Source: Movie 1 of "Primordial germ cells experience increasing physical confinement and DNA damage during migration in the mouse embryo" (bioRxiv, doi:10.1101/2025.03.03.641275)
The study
The authors examine primordial germ cells (PGCs), the precursors of sperm and eggs, in mouse embryos from E7.5 to E9.5, using fixed tissue and live imaging to study how these cells move and how the surrounding tissue affects them.

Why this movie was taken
It is part of the basic description of PGCs in the mesentery, the tissue around the hindgut. It shows a cultured E9.5 hindgut explant expressing Sox2-eGFP and mKate2-nls; no drug treatment is mentioned. Sox2-eGFP labels PGCs; mKate2-nls is a nuclear marker, seen here in many cells across the field. Three panels show the same field: left, merge (Sox2-eGFP magenta, mKate2-nls cyan); middle, mKate2-nls alone in grey; right, Sox2-eGFP alone in grey. Imaged by spinning disk confocal microscopy (25x objective) and denoised. The printed clock (hh:mm) runs from 00:00 to 03:07 over 76 frames, about 2.5 min apart if evenly spaced. The scale bar is probably 10 µm (the value for the related figure stills; not printed in the movie).

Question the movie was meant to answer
How do the shape and position of PGCs in the mesentery change over time?

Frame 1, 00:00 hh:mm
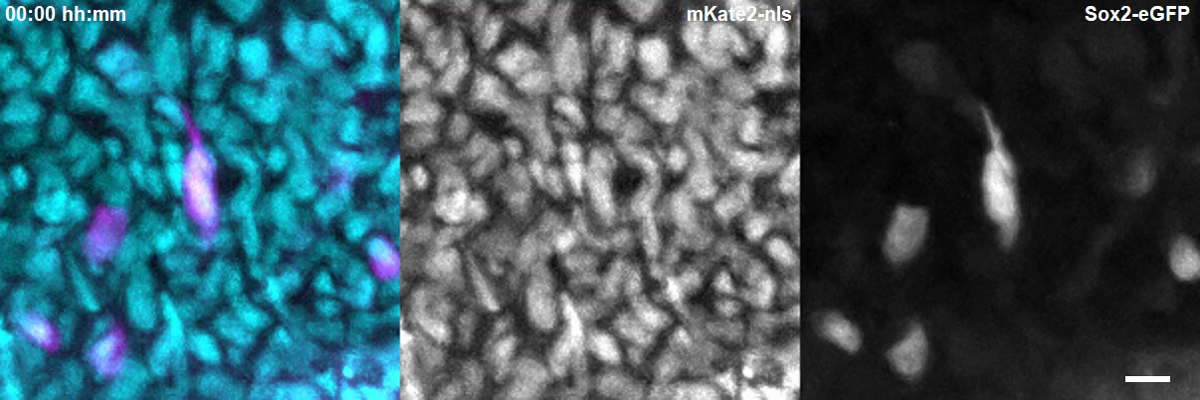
Mouse primordial germ cells (PGCs) at E9.5 are leaving the hindgut region, where they have been carried and have crawled, and must pass through the mesentery to reach the future gonads. Other work suggests that somatic cells supply survival and guidance cues such as Kit ligand and CXCL12, while PGCs move by actomyosin-driven shape change. The surrounding tissue is also a physical obstacle course, and this untreated explant tests how PGCs change shape and position within it.

Here a few scattered PGCs, marked by Sox2-eGFP, sit singly among densely packed somatic cells, whose mKate2-nls nuclei leave only narrow gaps. Because eGFP fills the cell, it shows outlines that the nuclear marker cannot. One PGC is strongly polarised: its spindle-shaped body tapers into a thin process almost free of mKate2, so cytoplasm without nucleus extends between neighbours. Its nucleus is elongated along the same axis, which suggests lateral confinement. End to end it spans roughly 30 µm, if the bar is 10 µm. The other bright PGCs are compact, ovoid or angular, and fainter ones probably lie out of focus or express less reporter. A still cannot tell whether the process is a leading protrusion, a trailing tail or a tether; the direction of movement will help decide.

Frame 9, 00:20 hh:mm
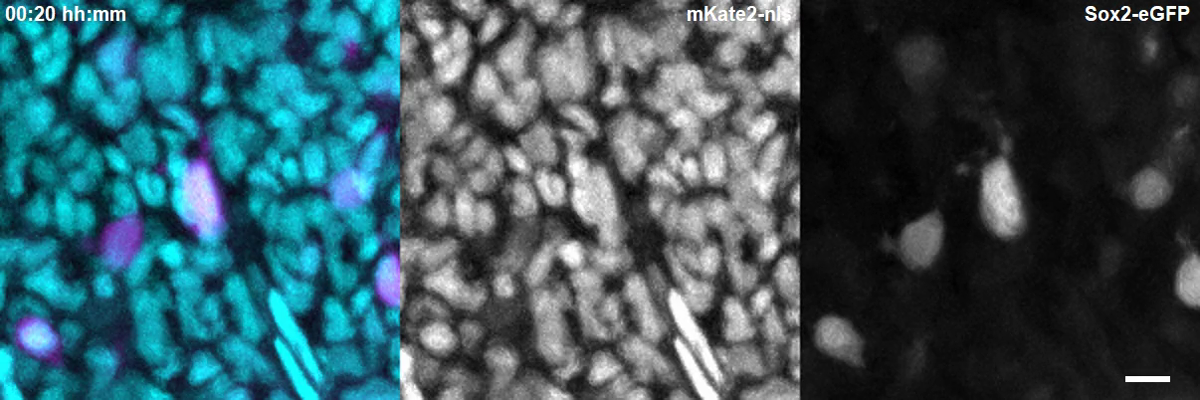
The polarised PGC is drawing in its long axis and remodelling its surface, while its body stays almost in place. Over 20 minutes its spindle-shaped body shortens from about 22 to 17 µm and broadens slightly, and its tapered lower end rounds up. The long process thins and fades, and from about 00:07 a short, branching projection forms beside its base, leaving only fine, irregular strands by 00:20. This fits relaxing cortical tension, which is not measured here. The nucleus stays a narrow rod until 00:17 and looks wide only at 00:20, when its signal merges with that of an adjacent somatic nucleus, so there is no clear sign yet that lateral squeeze on it has eased. With so little net travel, the process still cannot be called leading or trailing.

The neighbouring compact PGC goes from angular to rounded and shifts about 3 µm toward the polarised cell. It raises a pointed corner from about 00:05, then puts out a small projection on its far side from about 00:12. PGCs here are thus probing without necessarily migrating.

Somatic nuclei change abruptly between 00:17 and 00:20, so a focal shift probably explains the lower PGC's disappearance, the brightening PGC opposite, and some of the final loss of the process.

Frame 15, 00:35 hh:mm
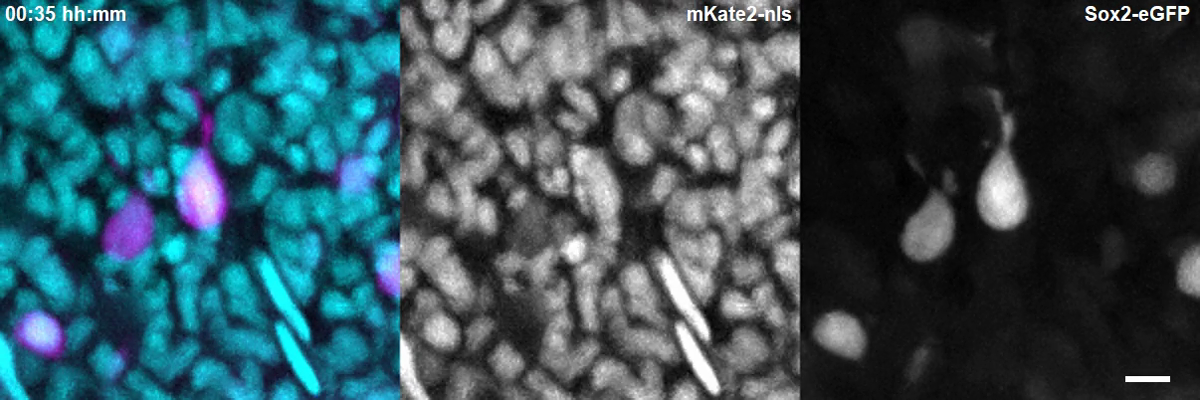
The polarised PGC is rebuilding its process rather than losing it. From about 00:22 the faint strands gradually join and thicken into a stalk about 15 µm long, with a small swelling along it, and the oval body becomes a teardrop. The stalk carries almost no mKate2 and threads between somatic nuclei, so cytoplasm is probably being pushed or drawn into a narrow gap while the bulky nucleus stays behind. Some brightening could come from a process returning to the focal plane, but the body's tapering argues for real shape change.

The neighbouring PGC loses its side projection and by about 00:30 tapers toward the same side as the polarised cell, with fine strands beyond its tip. PGCs can therefore redirect their protrusions within minutes. The matching direction may reflect a shared cue or the grain of the tissue; two cells cannot decide.

Both bodies move at most a few micrometres, so protrusion is still uncoupled from sustained travel, and leading versus trailing remains open.

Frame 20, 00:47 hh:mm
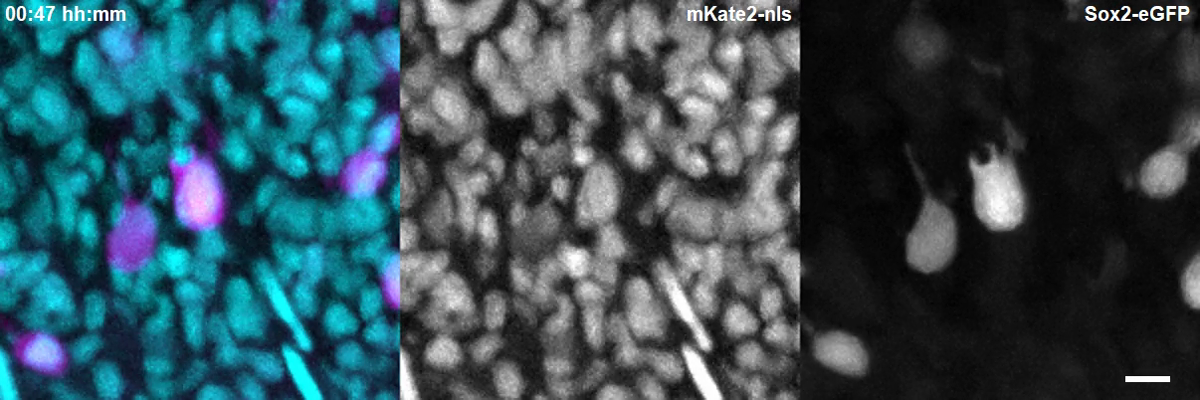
The polarised PGC keeps its body in place while it remodels its front, first branching its process and then raising a blunt, two-pronged edge beside the base of that process. From 00:37 to 00:42 the stalk forks and one arm lengthens sideways between somatic cells. By 00:45 the stalk has thinned and a small spike rises from the cell's shoulder. At 00:47 two short prongs flank a notch on that shoulder, while the old stalk persists as a shorter, fainter flap. A small, bright mKate2-positive body sits in the notch; it already lay beside the same shoulder at 00:40, outside the cell, so it is almost certainly the nucleus of a somatic neighbour. The PGC is probably moulding itself around that cell, and nothing here suggests engulfment.

A small focal shift may contribute, because the PGC opposite brightens at 00:45. Still, the new notch is hard to explain without some real reshaping.

The neighbouring PGC's faint strand becomes a continuous process about 13 µm long, with a short second spike toward the polarised cell. Its body shifts about 2 µm the other way, but nearby somatic nuclei shift similarly, so this is tissue drift. Both cells are still extending processes without clear travel.

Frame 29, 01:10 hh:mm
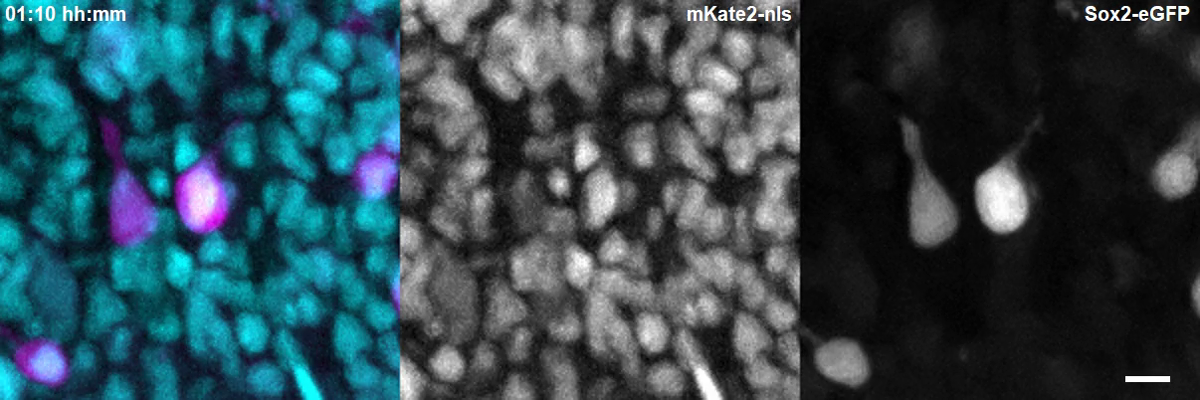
The neighbouring PGC now makes the first clear advance, and it moves toward its own process. Its rounded rear shifts about 6 µm that way in 23 minutes, mostly after 00:50, while surrounding somatic nuclei and the polarised PGC's body move much less, so drift alone cannot explain it. The process tip advances by a similar amount, the stalk thickens, and the body draws into a teardrop. For this cell, the process therefore behaves as a leading protrusion; cytoplasm probably flows into it while rear contraction pushes the bulky body along, though neither force is visible.

The polarised PGC stays put. One prong curls around the small somatic nucleus at 00:50, but by 00:55 the notch is gone and that nucleus again lies just outside the cell, so the moulding around it was transient. The stalk that persisted beside the notch then becomes a single fine process, which swings away from that nucleus and extends past another one without pulling the body forward. Protrusion alone is thus not enough for travel.

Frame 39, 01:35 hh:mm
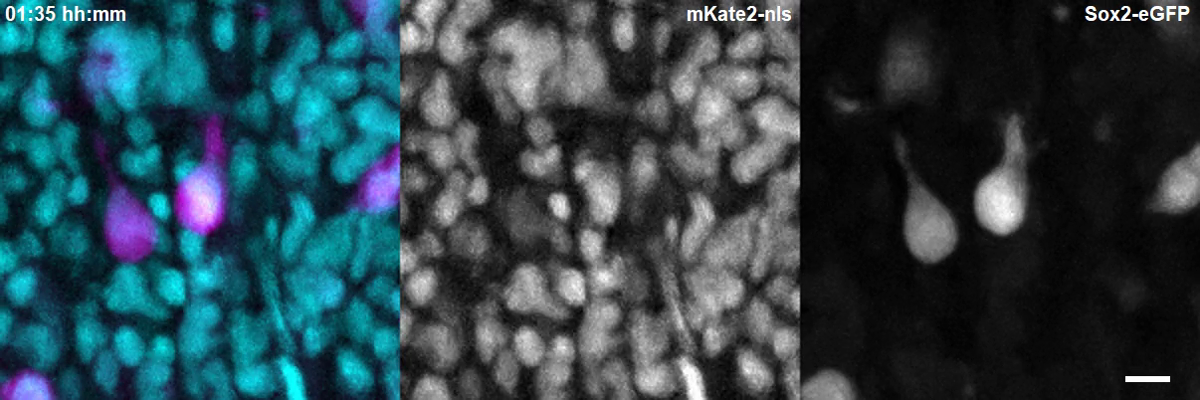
The two PGCs now swap behaviour. The polarised PGC tries out a branched front before committing to one process: its fine process forks by about 01:17 and keeps two thin arms until 01:30, and by 01:35 one straight stalk about 3 µm wide has replaced them, with the body tapering into it. Cytoplasm is probably flowing into one favoured arm as the other retracts, though a focal change could sharpen this switch. Its body barely moves in view, but adjacent somatic nuclei and the neighbouring PGC drift back 3–5 µm, so it probably gains a few micrometres on its surroundings.

The neighbouring PGC stalls. Its thick stalk thins, its body rounds, and a small fork appears at 01:22; it then regains a teardrop shape while drifting with the tissue. Advance is thus intermittent.

Two more distant PGCs extend or taper in other directions, which weakens the idea of one shared cue or tissue grain setting protrusion direction.

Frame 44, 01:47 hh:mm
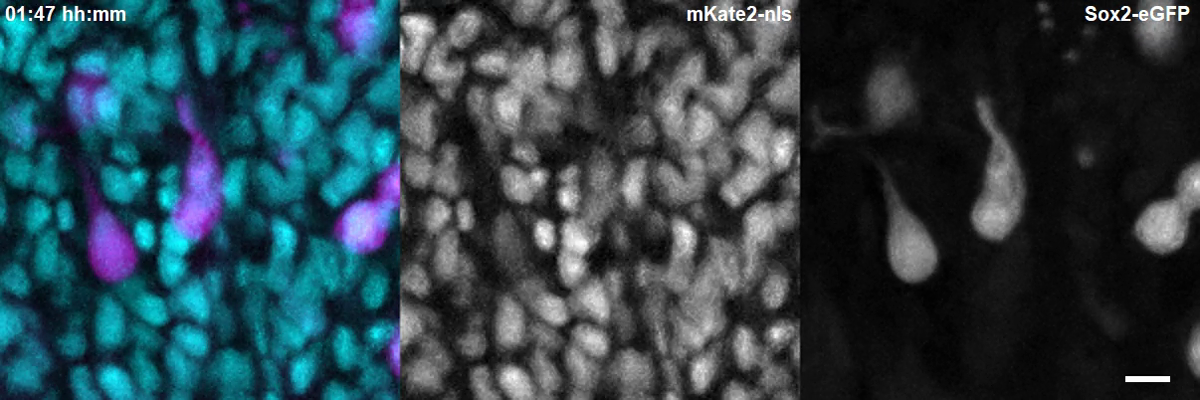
The polarised PGC finally advances behind its process. From about 01:40 a fine tip extends from the stalk, and by 01:47 the rounded body has drawn out into a spindle. Its mKate2 signal changes from a compact mass at the rear to a longer one reaching the stalk base, so the nucleus is probably deforming as it follows into the narrow gap, although overlapping somatic nuclei blur its outline. The tissue drifts the other way: relative to the small somatic nucleus between the two PGCs, the rear gains about 5 µm and the tip roughly 10 µm. This supports a leading role for its process too; the front is outpacing the rear, which may be held back by the bulky nucleus or by adhesion.

The neighbouring PGC keeps its teardrop shape and mostly drifts with the tissue, its stalk thickening briefly and then thinning. A distant PGC holds a long sideways process with a forked end, so protrusion directions remain varied.

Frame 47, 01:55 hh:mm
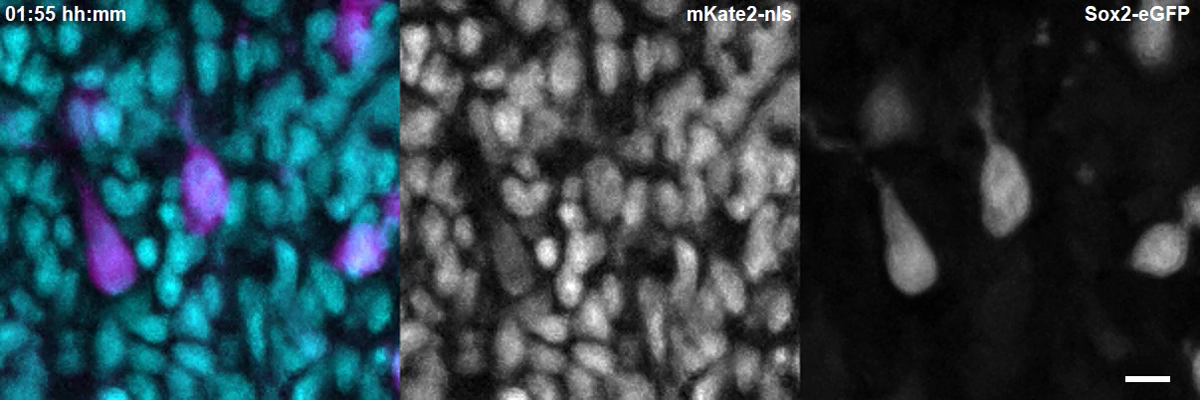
The polarised PGC now brings its rear up behind the nucleus. At 01:50 a crease separates the nucleus from a mostly nucleus-free rear lobe. By 01:55 that lobe has shrunk to a small cap, and the spindle has become a shorter, broader oval with the nucleus filling most of it. Rear actomyosin contraction or release of a rear adhesion could do this. The trailing lobe behind the nucleus makes rear adhesion more plausible than the bulky nucleus as the earlier brake. The rear moves only slightly forward in view, but it gains about 5 µm on the surrounding somatic nuclei, which slide backward. The process stays extended but becomes thin and faint, with an abrupt shoulder at the body, so the nucleus has not entered it; some dimming may be focal.

The neighbouring PGC gains only 1–2 µm. Its body tapers more smoothly, and its process thins to a faint, uneven strand that bends toward the foot of the distant PGC's sideways process. The two overlap in view, but this plane cannot show whether the cells touch. A more distant PGC turns from round to angular as its visible contact with another PGC narrows.

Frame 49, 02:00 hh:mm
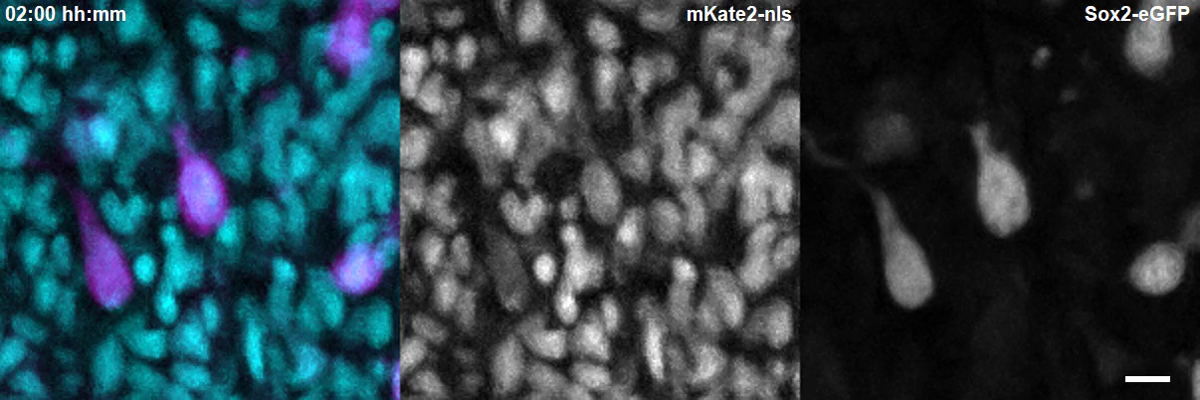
The polarised PGC trades its long, thin process for a shorter, thicker one while it keeps advancing. At 01:57 the process has visibly shortened and carries a fine side spike near its tip, with another small projection at the shoulder. By 02:00 those fine extensions are gone, the stalk is broad, and the body tapers into it without the abrupt shoulder. The PGC is probably retracting the unproductive tip while cytoplasm refills the base, though part of the tip may have left focus.

The nucleus becomes slightly longer and tilts toward the stalk but still does not enter it. The rear holds its place in view while somatic nuclei slide backward about 4 µm in 5 minutes, so it passes them at about 0.7 µm/min, as fast as in the previous interval. Nuclei ahead and behind slide back alike, so the view is probably following this cell and the slide is mostly its own advance. A nucleus-poor gap widens beside the stalk, perhaps room for the front or simply a focal change.

The neighbouring PGC keeps its teardrop shape and gains only about 1 µm. Its thin tip now lines up in one continuous curve with the sideways strand, so that strand can no longer be assigned to one PGC. The more distant angular PGC rounds up again, so that change was brief.

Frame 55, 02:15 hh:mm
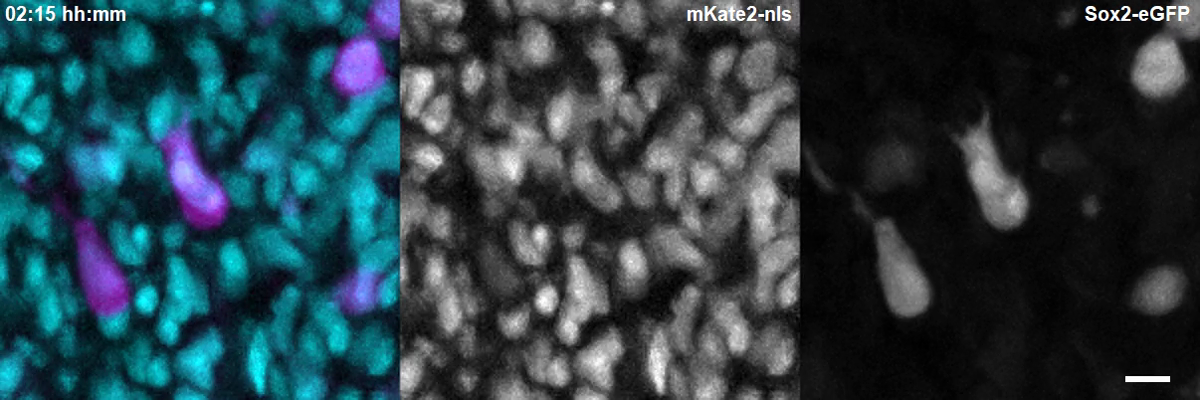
The polarised PGC now moves its nucleus into its widened front, the step that was missing at 02:00. Its mKate2 signal goes from oval to teardrop by 02:05–02:07, enters the stalk base by 02:10–02:12, and by 02:15 is long, bent and two-lobed, suggesting that the nucleus deforms to pass a bend or tight spot. An overlapping somatic nucleus could add to the lobed look, but the stepwise lengthening argues for real shape change.

The nucleus leaves a nucleus-poor rear cap, so front-directed pulling or rear contraction could be moving it; neither is visible. The front broadens and forks into two fine prongs by 02:12, still probing ahead. The rear gains roughly 6–8 µm on nearby somatic nuclei, mostly because they drift backward.

The neighbouring PGC also gains a few micrometres on the small nucleus beside it, its process thinning to a kinked strand beyond a new shoulder. A focal shift near 02:15 may exaggerate that thinning.

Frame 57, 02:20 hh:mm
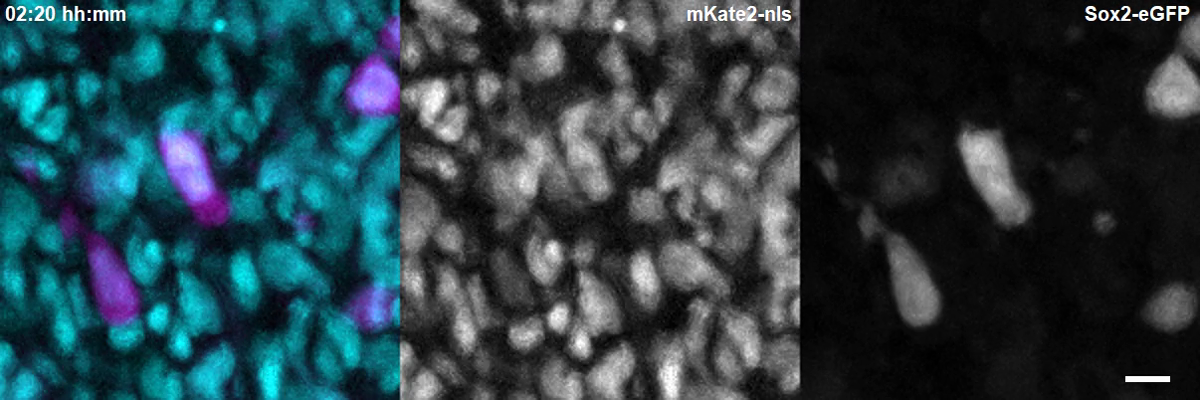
The polarised PGC has carried its nucleus through the tight spot and into the front half of the cell. The bent, two-lobed mKate2 signal straightens into a rod by 02:17 and keeps moving forward. The earlier rear cap becomes a rounded, nucleus-poor lobe roughly 6–8 µm long, so the nucleus is outpacing the rear. This fits the nucleus being pulled forward, or pushed by contraction just behind it, while the lobe lags, perhaps held by adhesion. Overlap with a somatic nucleus at the leading end blurs how far it has reached.

The front loses its long prongs and becomes a broad, blunt edge with short spikes, so the cell has widened its passage rather than lengthened its process. The rear holds its place in view, gaining about 4–5 µm as nearby somatic nuclei drift backward.

The neighbouring PGC largely drifts with the tissue. Its process narrows to a neck with a small swelling beyond, and its outer strand looks broken, probably because parts leave focus; actual severing cannot be shown.

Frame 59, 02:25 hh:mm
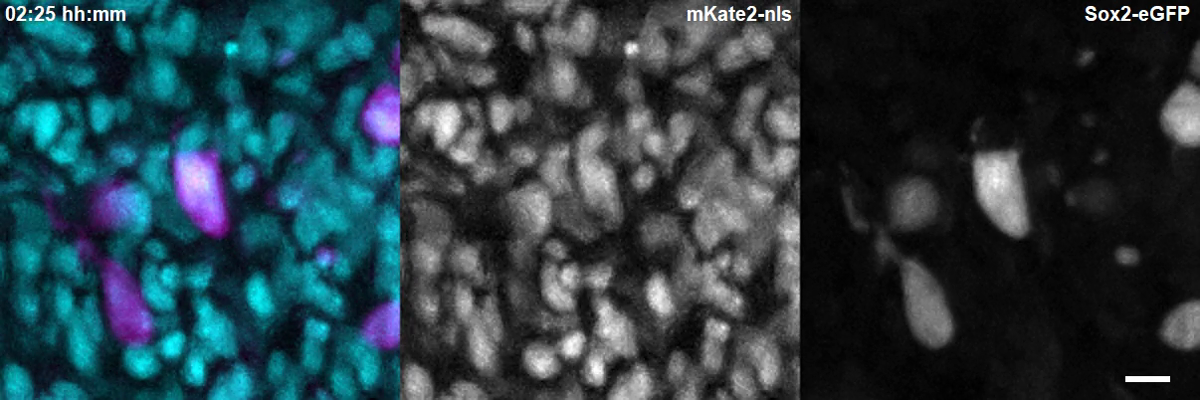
The polarised PGC now draws up its rear while its front stalls, completing another inchworm-like cycle. The nucleus-poor rear lobe shrinks to a tapered cap, and the cell becomes shorter and broader, with its nucleus filling most of the body. Nearby somatic nuclei slide backward about 5–6 µm; the rear slides about 4 µm, so it gains only 1–2 µm, while the front gains less than 1 µm. The cell has thus slowed sharply compared with the previous 20 minutes. Rear contraction or adhesion release fits the shortening, as at 01:55.

The front lies flat beneath a somatic nucleus, with fine prongs at both corners; one curves along the nucleus's side and reaches about 8 µm by 02:25. The cell is probably probing around an obstacle with thin extensions its body cannot yet follow. The mKate2 signal runs on past the flat edge into that somatic nucleus, so the leading end of the PGC's own nucleus cannot be placed exactly.

The neighbouring PGC mostly drifts with the tissue, gaining about 1 µm. Its outer strand is more continuous again, which argues against severing. A round PGC brightens nearby, so a focal shift may also sharpen the front's flat edge.

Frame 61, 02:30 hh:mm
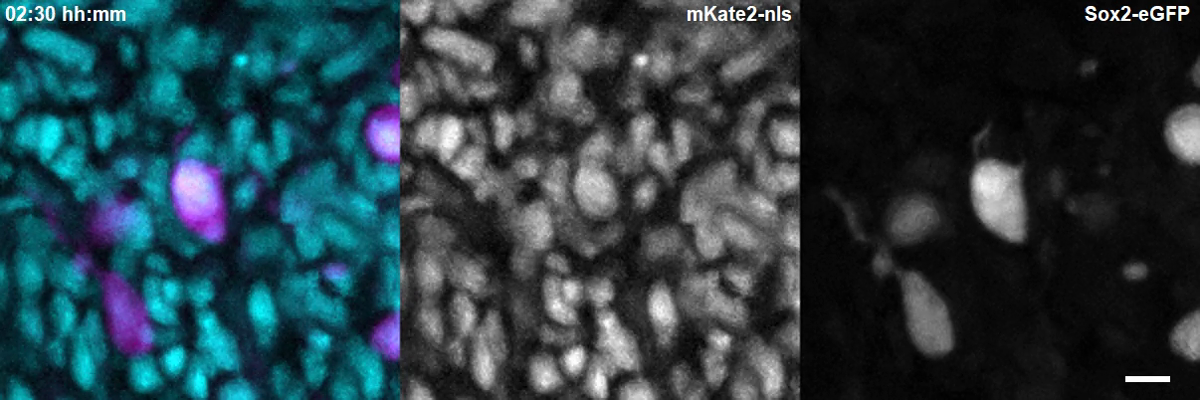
The polarised PGC pauses and rounds up behind the obstacle instead of pushing past it. Its body becomes slightly shorter and broader, and by 02:30 part of the flat front bulges into a smooth curve. Its mKate2 signal goes from an elongated form to a compact oval in the front half, leaving a nucleus-poor rear cap again. The nucleus is probably springing back as lateral squeeze or cortical tension eases, although less overlap with somatic nuclei could exaggerate this.

The longer prong persists beside the somatic nucleus, becoming straighter and reaching about 8 µm, while the opposite corner keeps a short spike. The cell thus keeps probing with its body stalled. Nearby somatic nuclei drift backward about 2.5–3 µm by 02:27 and then nearly stop; the rear gains only 1–2 µm on them and the front less.

The neighbouring PGC mostly drifts with the tissue. Its neck thickens briefly, then narrows again, while its continuous outer strand swings sideways, so its thin front remains mobile.

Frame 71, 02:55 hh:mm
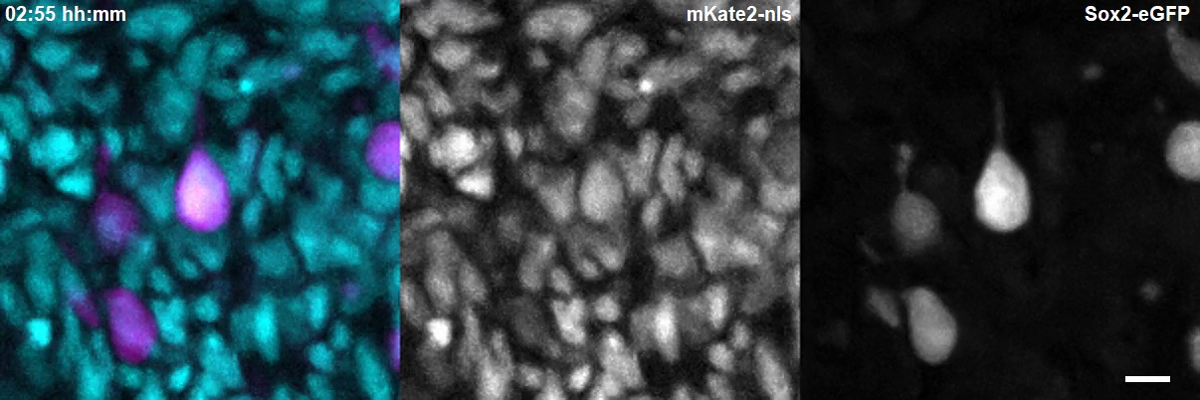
The polarised PGC breaks its stall by committing to one prong. From about 02:35 the opposite spike disappears and the blunt front tapers into a single fine process, which is about 7 µm long at 02:42 and about 13 µm by 02:55. The rear cap shrinks and rounds off, leaving a teardrop largely filled by the nucleus, which does not enter the process. The rear advances about 2 µm in view while somatic nuclei slide backward 3–5 µm, so it gains about 6 µm, most of it by 02:42. Because most of the gain comes before the process reaches its full length, rear contraction is a likelier driver than traction through that process, though parts of the process may have been out of focus. This resembles the earlier shift from branched front to single stalk.

The round PGC nearby tapers by 02:42 and grows a knobbed process about 11 µm long in a similar direction, as its body rounds again; focus may contribute to its reveal.

The neighbouring PGC shortens and rounds. Its swelling enlarges beyond the neck, then looks detached at 02:55. Retraction of the neck, its loss from focus, or actual separation could explain this.

